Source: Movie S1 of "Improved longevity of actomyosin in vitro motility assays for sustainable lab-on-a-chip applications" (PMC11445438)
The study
The authors use purified rabbit fast skeletal muscle proteins, with no cells. Heavy meromyosin (HMM, a myosin motor fragment) is adsorbed to a silanized (TMCS) glass coverslip in a small open flow cell. Actin filaments are added, then assay solution containing MgATP and an oxygen scavenger mixture. They test what affects function over hours, exchanging solution and adding actin every 30 min.

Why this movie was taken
It is the first check, just after the first addition of assay solution (45 mM ionic strength, flow cell kept on the microscope stage at about 24–26 °C). Bright objects in grayscale are actin filaments labelled with rhodamine phalloidin; HMM is unlabelled. Single panel, widefield fluorescence, 63x objective, 123 x 123 µm, about 4.95 frames per second, shown in real time; 100 frames, about 20 s.

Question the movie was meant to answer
At this time point, how do the actin filaments behave on the surface: do they move, what fraction, and how fast?

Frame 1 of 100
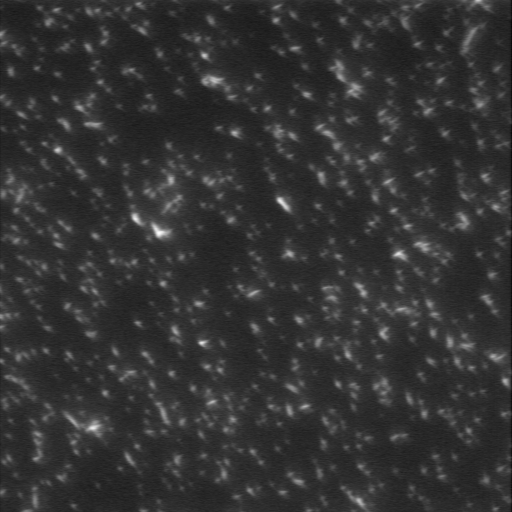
Fast skeletal HMM, the two-headed motor fragment of myosin, is adsorbed unseen to the silanized glass, and rhodamine-phalloidin actin filaments lie on it. In this assay, each head binds ATP, lets go of actin, hydrolyses the ATP, rebinds weakly, then releases phosphate and swings its lever arm. Because the heads are fixed to the glass, the filament is what moves, sliding pointed end first. At saturating ATP, the rate at which heads release ADP and detach largely limits speed. At 45 mM ionic strength, electrostatic attraction helps keep actin close to the motors. Heads that are damaged or short of ATP would stay bound and act as brakes, so the moving fraction and the speed together test how healthy the surface is at the start of a long experiment.

Actin is now densely captured across the surface: roughly 660 separate pieces can be resolved, mostly short filaments of about 1–3 µm, with few longer ones and some brighter clusters that are probably bundles or overlapping filaments. In related HMM assays, motor forces themselves break filaments and shorten them soon after ATP is added (PMC7948409), which could explain so many short pieces. Most short pieces appear tilted the same way, but this is probably blur from the optics and not real alignment of the actin. Binding is therefore clear, but one frame cannot separate sliding filaments from filaments held in rigor; the next frames must show that.

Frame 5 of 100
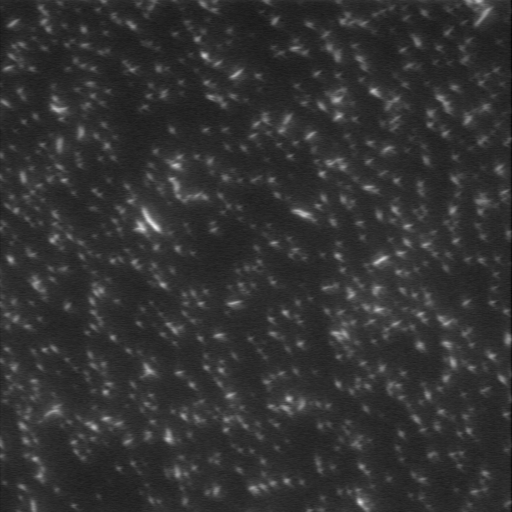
The HMM is actively cycling ATP and driving the actin: filaments advance within 0.2 s and cover several micrometres over the 0.8 s interval. The bright central filament glides about 5 µm along its long axis, its front bending onto a new heading while the body follows. Other traceable filaments travel in different directions, some nearly opposite. Flow or stage drift would carry them all the same way, so each is probably being pulled according to its own polarity by randomly placed heads that swivel to bind it. The bright filaments that can be followed make about 6–7 µm/s. Related HMM assays at 25–27 °C averaged about 5–6 µm/s at a lower and 8.4 µm/s at a higher motor density (PMC7948409), so this speed shows active motors but cannot by itself show that few heads are braking them.

The central filament and a bright neighbour also lengthen from compact shapes, perhaps as motors pull out a folded filament or slide a bundle's members past each other. About a fifth of the resolvable pieces, mostly short and including a spot in the upper part of the field, stay put for the whole 0.8 s, probably held by damaged heads. Most pieces do change place, though crowding makes the exact moving fraction uncertain.

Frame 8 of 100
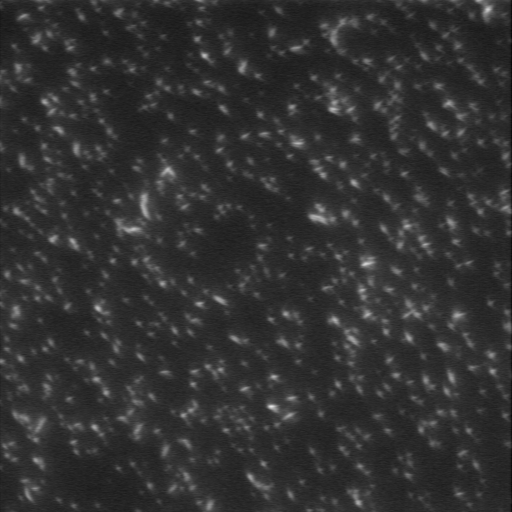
The HMM surface keeps sliding actin without visible slowing, and filaments now show how they steer. Over 0.6 s the central bright filament advances about 4 µm on nearly the same heading, while the long one to its left goes a similar distance the other way and curves as it travels. Both move at roughly 6–7 µm/s, steadily from frame to frame. Other traceable filaments make about 5–6 µm/s, and two swing their axes as they go. In this assay, the free leading tip fluctuates until a new head catches it; that capture probably sets each turn, and the body follows the tip's path.

Neither long filament lengthens further, so the earlier lengthening may partly have been overlapping neighbours separating. A crooked row beside the left filament breaks up into separate spots, either by fragmentation or because independent filaments diverged.

The stuck spot in the upper field has still not moved, consistent with rigor-like heads. It is not exceptional: roughly a quarter of the resolvable pieces, mostly short ones, hold position over these 0.6 s, while the long filaments do not.

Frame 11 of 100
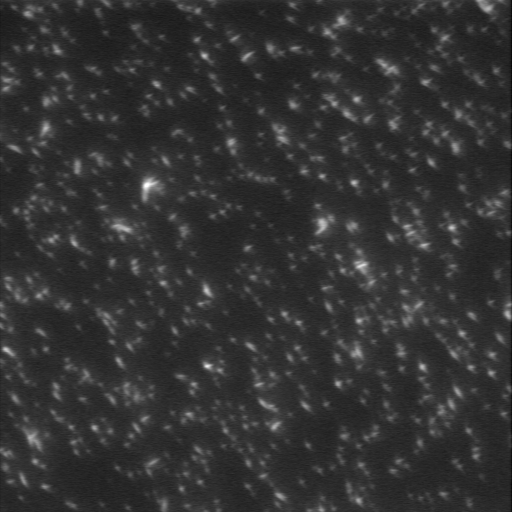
The motors keep pulling at full speed, and now filaments run into each other and turn sharply. On the left, the long filament advances tip-first while a second one slides down onto its tip; they meet at an angle. Its tail keeps advancing about 1.4 µm per frame (roughly 7 µm/s), yet the visible leg shortens and the corner brightens. The heads behind are therefore still driving actin into the junction, where it probably overlaps, bends or starts rerouting along the other filament; one projected image cannot decide which.

The compact filament on the right of the central clearing folds into a hook within a few micrometres, its front apparently recaptured on a new heading, although a snagged tip would look similar. A filament below the clearing swings its axis while still making about 6 µm/s.

Held actin is common: just under 90 of about 660 resolvable pieces, roughly one in eight, have kept their place since the first frame, probably tethered by rigor-like heads, though some could be specks stuck to the glass. They are scattered among moving filaments and remain a minority.

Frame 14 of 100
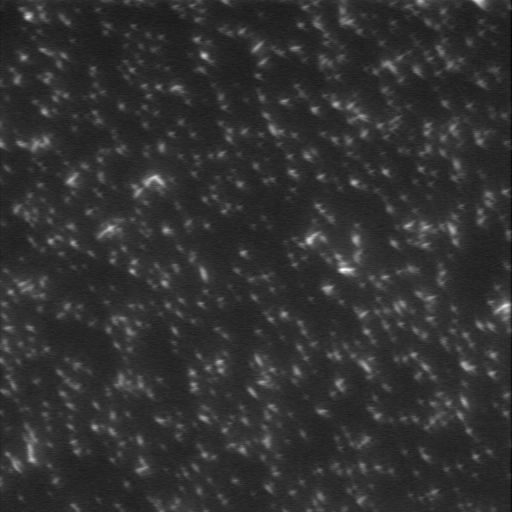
The motors resolve two of the tangles instead of stalling in them. At the left junction, the bright compact corner opens into an arch about 9 µm long, its two arms spreading in opposite directions. Heads must still be pulling there; either two overlapping filaments slid past each other or one bent filament was drawn out.

The hook filament straightens and then curves again while advancing about 4 µm (roughly 7 µm/s), so its bend was a steering turn, not a lasting snag. Below it, another filament makes about 6 µm/s nearly sideways to its earlier axis, with dimmer actin trailing back in a curve, as expected when the body follows its captured tip.

A bright short piece beside the hook, nearly still shortly before, now slides about 3 µm, so it was slow or only briefly tethered. The upper-field spot and one right of the midline remain fixed, probably by rigor-like heads, with no sign of general slowing.

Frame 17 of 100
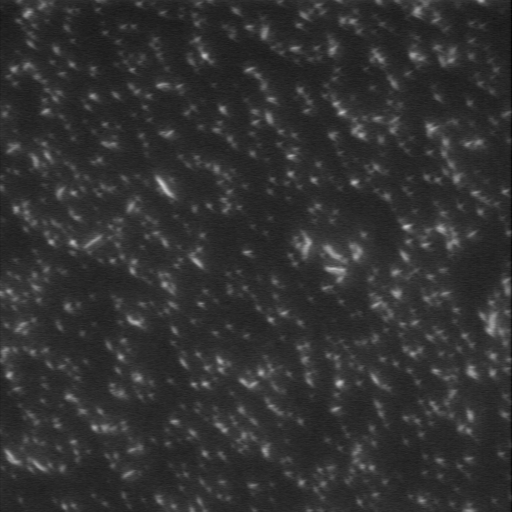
The motors separate actin that had been stacked or tangled, while sliding continues at about the same speed. At the left junction the arch becomes one straight filament of about 7 µm, its leading end gaining roughly 4 µm, while a dimmer piece drifts from the other arm. This favours two overlapping filaments being carried off separately, though a break at the bend is possible. At the right edge, a bright rod splays into a brush of filaments, as expected if heads pull bundled members in different directions.

The filament below the junction slides 4 µm straight along its axis (about 7 µm/s), and several shorter ones make 5–6 µm/s. The hook filament, however, compacts and reopens as a chevron with only about 2 µm net progress, so calling its bend simply a steering turn was premature; partial snagging or overlap is possible.

The two fixed spots remain, and another piece low in the field changes shape without advancing, probably because a rigor-like head tethers it while active heads pull its free parts.

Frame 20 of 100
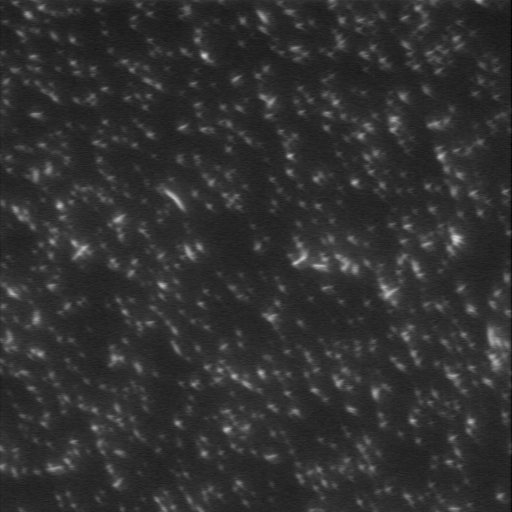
The motors now drive filaments into and across one another, and the ones that can be followed hold their speed. The filament freed from the left junction advances almost 4 µm into a shallow arc (roughly 6 µm/s). Below it, another keeps its heading for a similar distance while a shorter filament comes to lie across it as an X. In other HMM assays, filaments usually pass over each other, because the upper one is still reached by heads on either side. Right of the central clearing, a rod slides nearly 4 µm along its axis, and the hook filament gains about 2–3 µm with its front bending sideways, so it is not simply anchored.

The brush at the right edge also advances, its members still fanning.

About a fifth of the resolvable pieces hold position over this interval, but only about one in ten of the original pieces has been still since the first frame. Many stops therefore end within a few seconds. The held pieces are mostly short; short filaments touch few heads, so one rigor-like head can probably outweigh the cycling ones.

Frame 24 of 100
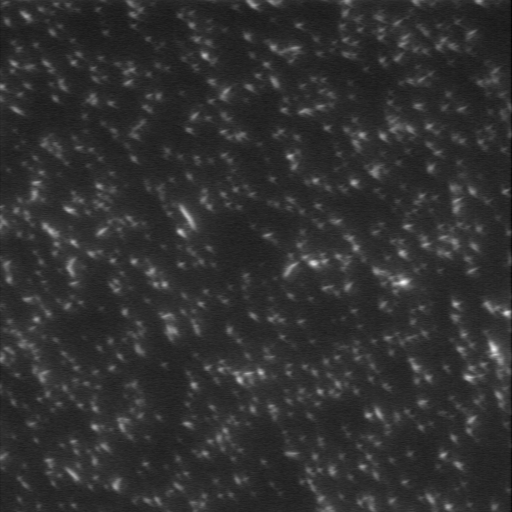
The cycling heads keep most traceable actin moving at an undiminished rate, while crossings are cleared and new tangles form. The long filament left of the clearing straightens from its arc and slides nearly 6 µm (about 7 µm/s). The X below it resolves as one filament comes out curved, at roughly 5–6 µm/s, so the crossing did not trap it.

Right of the clearing, the rod advances at first, then contracts into a bright spot that barely moves for the last 0.4 s. Heads behind a snagged front would buckle a filament this way, though a sharp turn or overlap could look similar. The hook filament's chevron opens, a second piece slides in from the right, and the two merge into a bright knot; its shape changes thus partly reflect neighbours overlapping. A bright cluster farther right disperses into dim pieces, probably separate filaments diverging, although fragmentation is possible.

The held short pieces, including the upper-field spot, remain fixed, as expected for lasting rigor-like attachment.

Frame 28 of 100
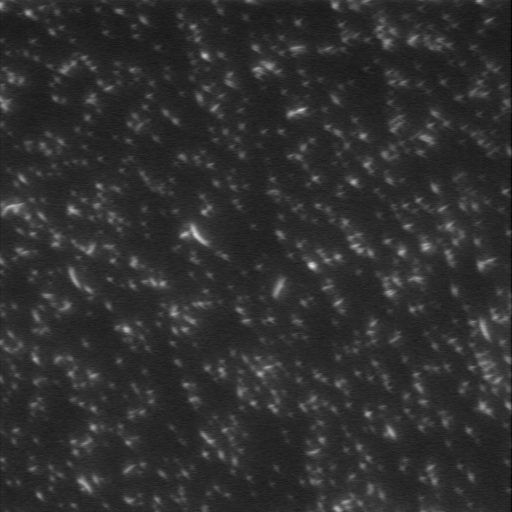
The cycling heads sustain fast sliding, and moving and held actin now lie side by side, so whatever stops a filament acts locally. Low in the right half, a filament slides about 5.5 µm away from a short bright piece that stays put. The curved filament right of the clearing likewise straightens and leaves the bright spot beside it, and the long filament left of the clearing passes another held piece, its front curving. All three make roughly 6–7 µm/s. The spot right of the clearing stays compact and still. No held piece lay at that place before the rod ran into it, so the rod itself has probably bunched up against a tether, its rear pushed into a front that cannot advance.

At the right-edge brush, one filament pulls away while dim members spread behind it, as expected if heads sort bundled actin of mixed polarity. The bright knot opens into a V and then several short pieces, either overlapping filaments diverging or motor-driven fragmentation. The filament freed from the X slows, perhaps briefly snagged.

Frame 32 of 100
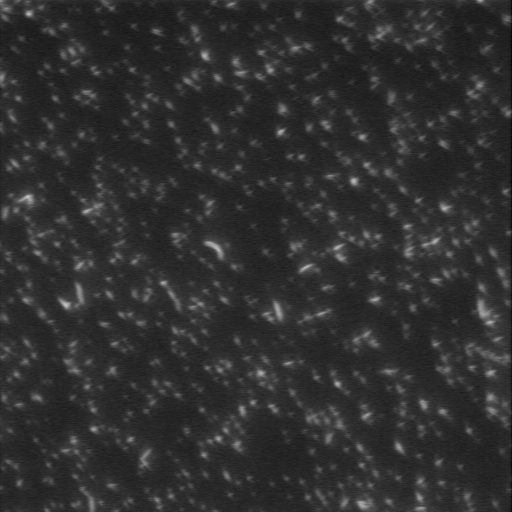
The heads still drive most traceable actin at 5–7 µm/s, and one apparent tether proves temporary. The compact bright spot right of the clearing holds position for another 0.4 s, then opens into a gently curved rod about 4 µm long that begins to creep away. Nothing is left behind at the site, which supports the buckling reading: a bunched filament was probably pulled straight once a snag let go, after roughly 1.8 s of arrest. Not every stop is therefore lasting damage.

The filament left of the clearing slides about 5 µm as its front curls onto a new heading. The one right of the clearing swings its axis without slowing. The filament freed from the X recovers to about 5 µm/s, and another piece then meets its tail at an angle, forming a V. In the upper field, a bright rod dims and gives way to separate short pieces, through bundle splitting or fragmentation.

The upper-field spot and several other short pieces stay fixed, probably by longer-lasting rigor-like heads.

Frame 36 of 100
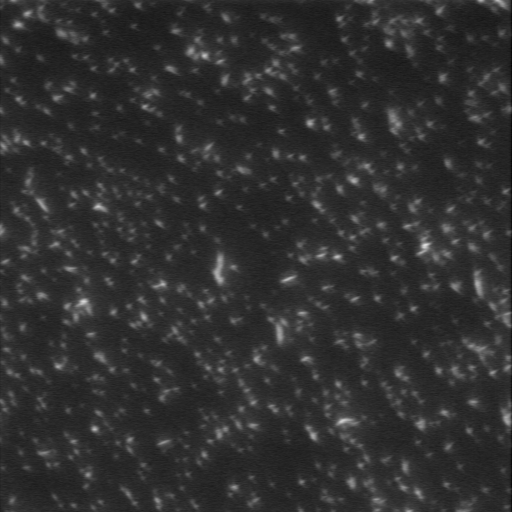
The heads now carry the released rod at full speed while another filament appears to snag, so stopping remains local. The rod right of the clearing slides about 5 µm (roughly 6 µm/s), supporting a temporary tether without proving it. The filament left of the clearing completes its turn and straightens along the heading its front took, at a similar rate; the one below the clearing crosses dim actin without slowing.

Farther left, an approximately 8 µm filament draws up within about 0.4 s into a bright spot where one end already lay, then barely moves. Heads behind a held front probably buckled it, though a sharp turn or overlap is possible. A rod toward the right edge likewise crumples into a zigzag.

At the right-edge brush, two parallel rods appear before one pulls clear, favouring sliding apart over fragmentation. The V on the left collapses into a knot, then splays.

The upper-field spot stays fixed, probably in rigor.

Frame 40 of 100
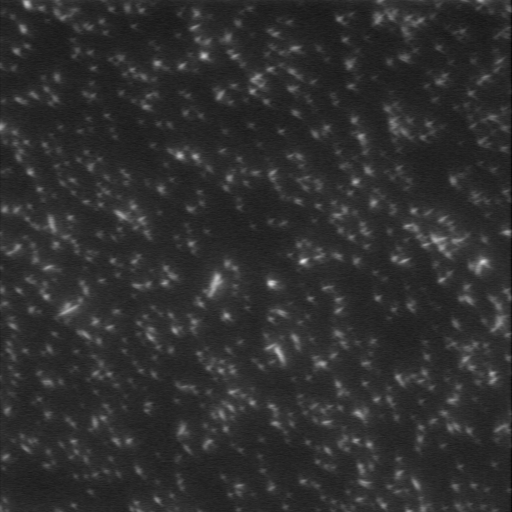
The buckled filament farther left is now let go, so its stop was as temporary as the earlier one. Its compact spot stays almost still for about 0.2 s, then slides roughly 5 µm as a bright head with dim pieces strung out behind it. The cycling heads probably overcame, or outlasted, a weak tether. The trailing pieces could be fragments or neighbours. The knot below it likewise pulls out into a straight rod and glides away.

My reading of the zigzag toward the right edge as a crumpled rod looks wrong: it spreads into several dim, diverging branches, so overlapping filaments were probably being drawn apart.

Elsewhere sliding holds at about 5–6 µm/s, in different directions. One rod near the right edge slides nearly 5 µm before its front folds into a hook. The rod that was released right of the clearing slows over the last 0.4 s and compacts into a spot, for a second time. The spot carries about the same total fluorescence as the rod did, so one filament has probably bunched at a new snag, not come to overlap another. Several short upper-field pieces remain fixed, suggesting longer-lived attachment.

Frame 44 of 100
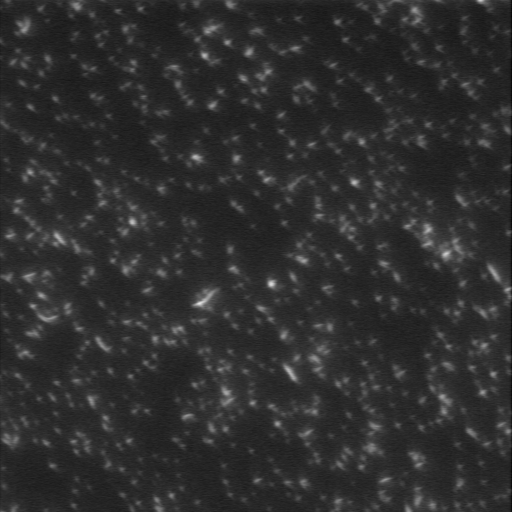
The heads turn two bent filaments onto new headings, so neither bend marks a lasting snag. The hook near the right edge stays folded for about 0.2 s with little net progress, then straightens and slides off almost at right angles to its former axis. The hooked filament below the clearing also straightens, its bent rear following the front, and covers nearly 6 µm (about 7 µm/s). Far left, another makes about 6–7 µm/s as it curves into an arc, while the filament beside the clearing swings its axis and makes only about 4–5 µm/s.

The rod that compacted just right of the clearing has snagged: it stays a round, bright spot for the whole 0.8 s, moving at no more than about 1 µm/s. Above and to its right, a dimmer piece lengthens and shrinks in nearly one place, probably a short filament crossed by another. Farther left, a bright rod shortens to a spot that then barely moves, a possible new snag. The upper-field spot remains fixed, probably by rigor-like heads.

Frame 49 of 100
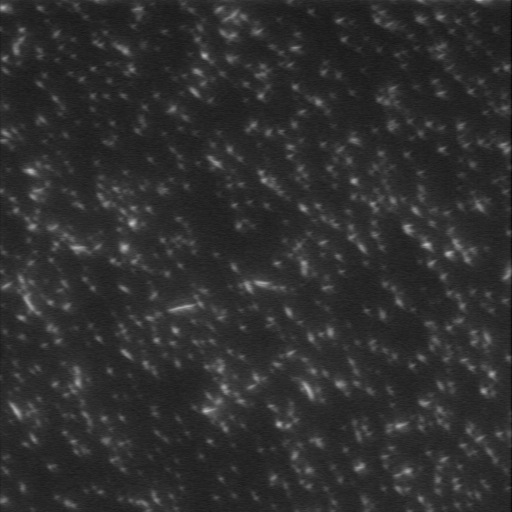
The cycling heads keep most traceable actin moving, and they now free the filament that had bunched just right of the clearing. Its bright spot holds for about 0.4 s more, then lengthens from its place into a rod of about 6 µm and slides off, reaching roughly 5–7 µm/s by the end. Total fluorescence stays about the same through bunching and opening, so a single filament was probably held at its front for about 1.2 s, buckled by the heads behind and pulled straight again. Permanent rigor cannot explain it, since this filament has now stopped and restarted twice.

The filament left of the clearing loses its forked rear as it covers about 6 µm (roughly 6 µm/s), either because its bent tail follows the front or because a neighbour separates. The filament below the clearing and the far-left arc keep a similar pace while changing heading. Near the right edge, another filament folds through a V into a U and partly leaves the field: its front was probably captured by heads far off its old axis.

The upper-field spot and other short pieces stay put, so longer-lived attachment persists locally.

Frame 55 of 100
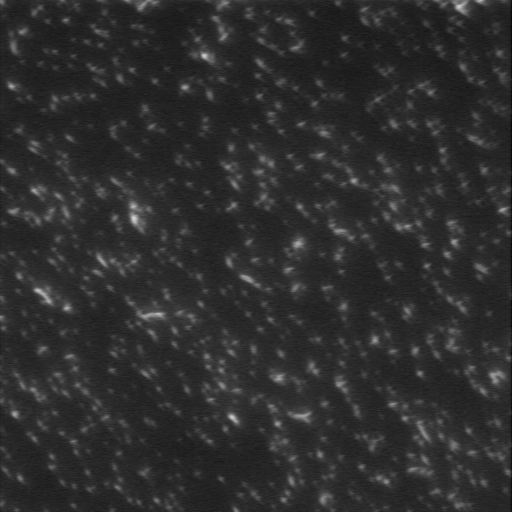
The heads now carry one filament through almost a complete reversal. The far-left arc folds into a V within about 0.2 s, opens into an arch, then straightens along the opposite arm as successive parts cross the bend. A recaptured tip with the body following fits best, and the turn limits net progress to roughly 3–4 µm/s.

The filament left of the clearing still covers about 7 µm (near 6 µm/s). Its leading end briefly slows as a second limb splays from it, then dim pieces separate behind, either a folded end or a neighbour passing the other way. A filament farther down curves sideways at about 5 µm/s.

The filament freed just right of the clearing runs into a dimmer neighbour within 0.4 s. The two merge and brighten, then the pair tilts onto another axis and creeps at about 1–2 µm/s for some 0.6 s before gaining speed again. An encounter or a third brief snag could explain the pause.

The upper-field spot remains fixed, so local holding persists without general slowing.

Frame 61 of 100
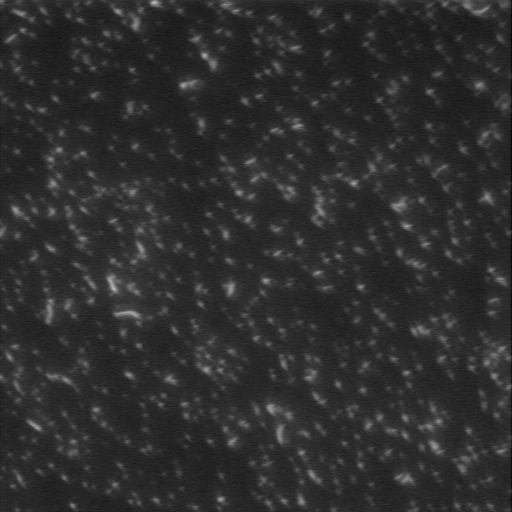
The heads now reorient several filaments by folding them, and this costs net progress without lasting arrest. The far-left filament holds its axis, compacts within about 0.4 s, then re-emerges turned downward, netting only about 4 µm (3–4 µm/s). A rod near the midline likewise shrinks to a spot and leaves at a steep angle to its old axis. The curved filament farther down closes into a V before a rod emerges from one arm. Heads capturing the front off-axis while others push the rear would cause this, though a brief snag and buckling fits too.

The filament left of the clearing bows and then arches but keeps advancing, passing a rod travelling on a different heading; both make about 5 µm/s, at the low end of earlier estimates but too few to show general slowing. Above them, a bright cluster stays put for about 0.4 s, then disperses, and a rod slides away, probably overlapping filaments separating.

The upper-field spot and several short pieces stay fixed.

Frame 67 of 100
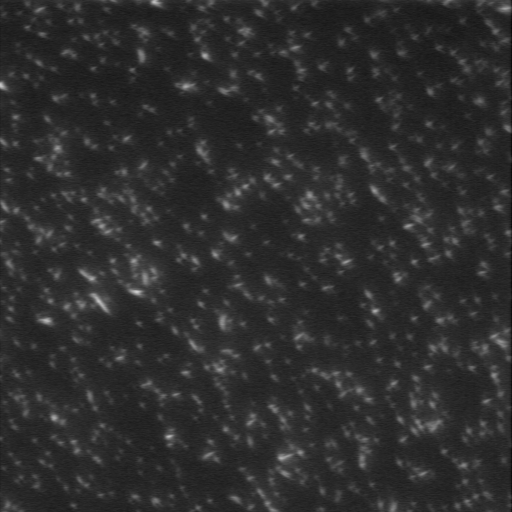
The heads now hold one filament in check while its neighbours keep sliding, so arrest is again local. The far-left filament, just turned downward, bunches into a bright spot, stays put for about 0.6 s, then begins reopening at right angles to its old axis. A snagged front with heads still pushing the rear would do this, and the sideways exit suggests they eventually worked it free.

The filament left of the clearing loses its arch, curls its leading end upward and straightens along that heading, covering about 7 µm (near 6 µm/s): tip capture, with the body following. The rod above it folds and leaves almost crosswise, then slows and shortens. The rod near the midline makes about 7 µm/s, so the previous interval's 5 µm/s was local variation, not fading activity.

The rod above this group folds into an inverted V and splays into separate pieces while advancing, by bundle sorting or fragmentation. The upper-field spot remains fixed.

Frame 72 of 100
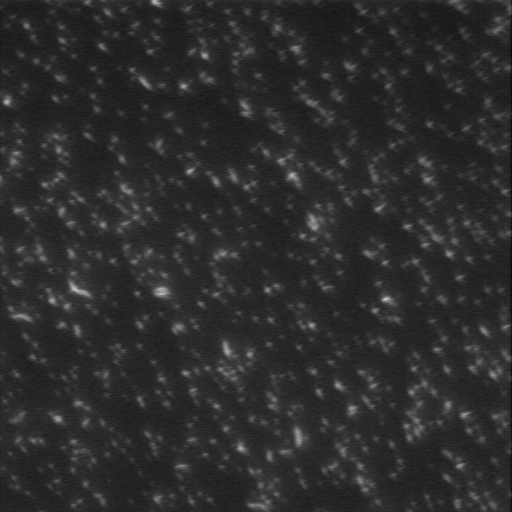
The cycling heads have freed the far-left filament, so its arrest was temporary. From the bunched spot it opens into a rod within about 0.2 s, then slides off toward the left edge nearly crosswise to its old axis, creeping at first and then making about 6–7 µm/s.

To its right, a filament sliding steeply downward meets a bright horizontal rod. They form a T, then a chevron, and finally two short parallel strands, while the pair still covers about 6 µm. Two filaments may have become aligned by the encounter, as happens in other dense motility assays, or one may be folded into a hairpin. Either way, the heads carry it without stalling.

The long rod between them turns leftward before its front tips upward. A lower-field rod compacts and re-extends almost vertically, while the midline and upper-left rods descend at about 6–7 µm/s. The upper-field spot and a neighbouring piece stay fixed, so local, probably rigor-like holding persists without general slowing.

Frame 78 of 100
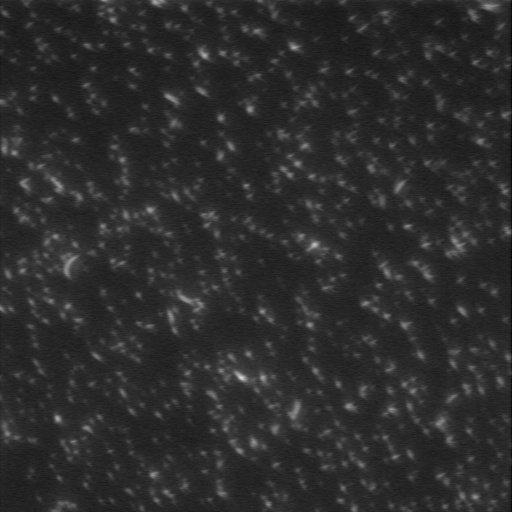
The cycling heads separate the two parallel strands, which favours two filaments briefly aligned by their encounter over a folded hairpin. The pair bunches, opens into a forked shape within about 0.4 s, then splits. One strand slides rightward and gathers an angled neighbour or bent end at its tip, while the other descends steeply, at roughly 5.5 and 6.5 µm/s. Touching filaments evidently did not lock together.

The long rod to their left straightens along its upturned tip, then curls that tip back to the right, becoming a C while averaging about 5 µm/s. Heads have probably recaptured the front on a new heading before the rear caught up. The midline and upper-left rods hold about 6 µm/s, and the far-left filament leaves the field.

Right of the clearing, a compact bright cluster descends steadily at about 5 µm/s, so compactness alone does not mean arrest. The upper-field spot stays fixed, as it has from the start. A second spot, low on the left, is also still, but actin came to rest there only about 2 s ago, so it cannot yet be called a lasting attachment.

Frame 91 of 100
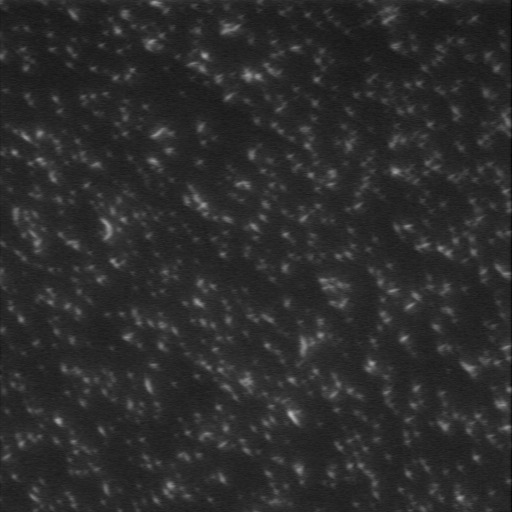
The cycling heads keep most of the filaments that can be followed sliding at about 5–6.5 µm/s, but the rightward strand of the separated pair now stops. Within 0.8 s it draws up into a bright spot at a place where a short piece has been held since the movie began. It stays bunched for about 1 s; then the spot falls back to the held piece's own brightness, so the strand's actin has probably slid on or broken away. Whatever fixes the old piece, perhaps rigor-like heads, may have caught the passing strand's front, though simple overlap contributes. Its former partner keeps descending at about 6 µm/s.

Below and to the right, two bright filaments each cover 15–16 µm, one sliding obliquely downward and the other straight up, on net headings about 120° apart, which flow could not produce. The rising one briefly forks and curves without stopping. The C-shaped filament straightens, then bends again at its front, netting only about 12 µm (under 5 µm/s), because steering costs progress.

The upper-field and low-left spots stay fixed, probably by rigor-like heads.

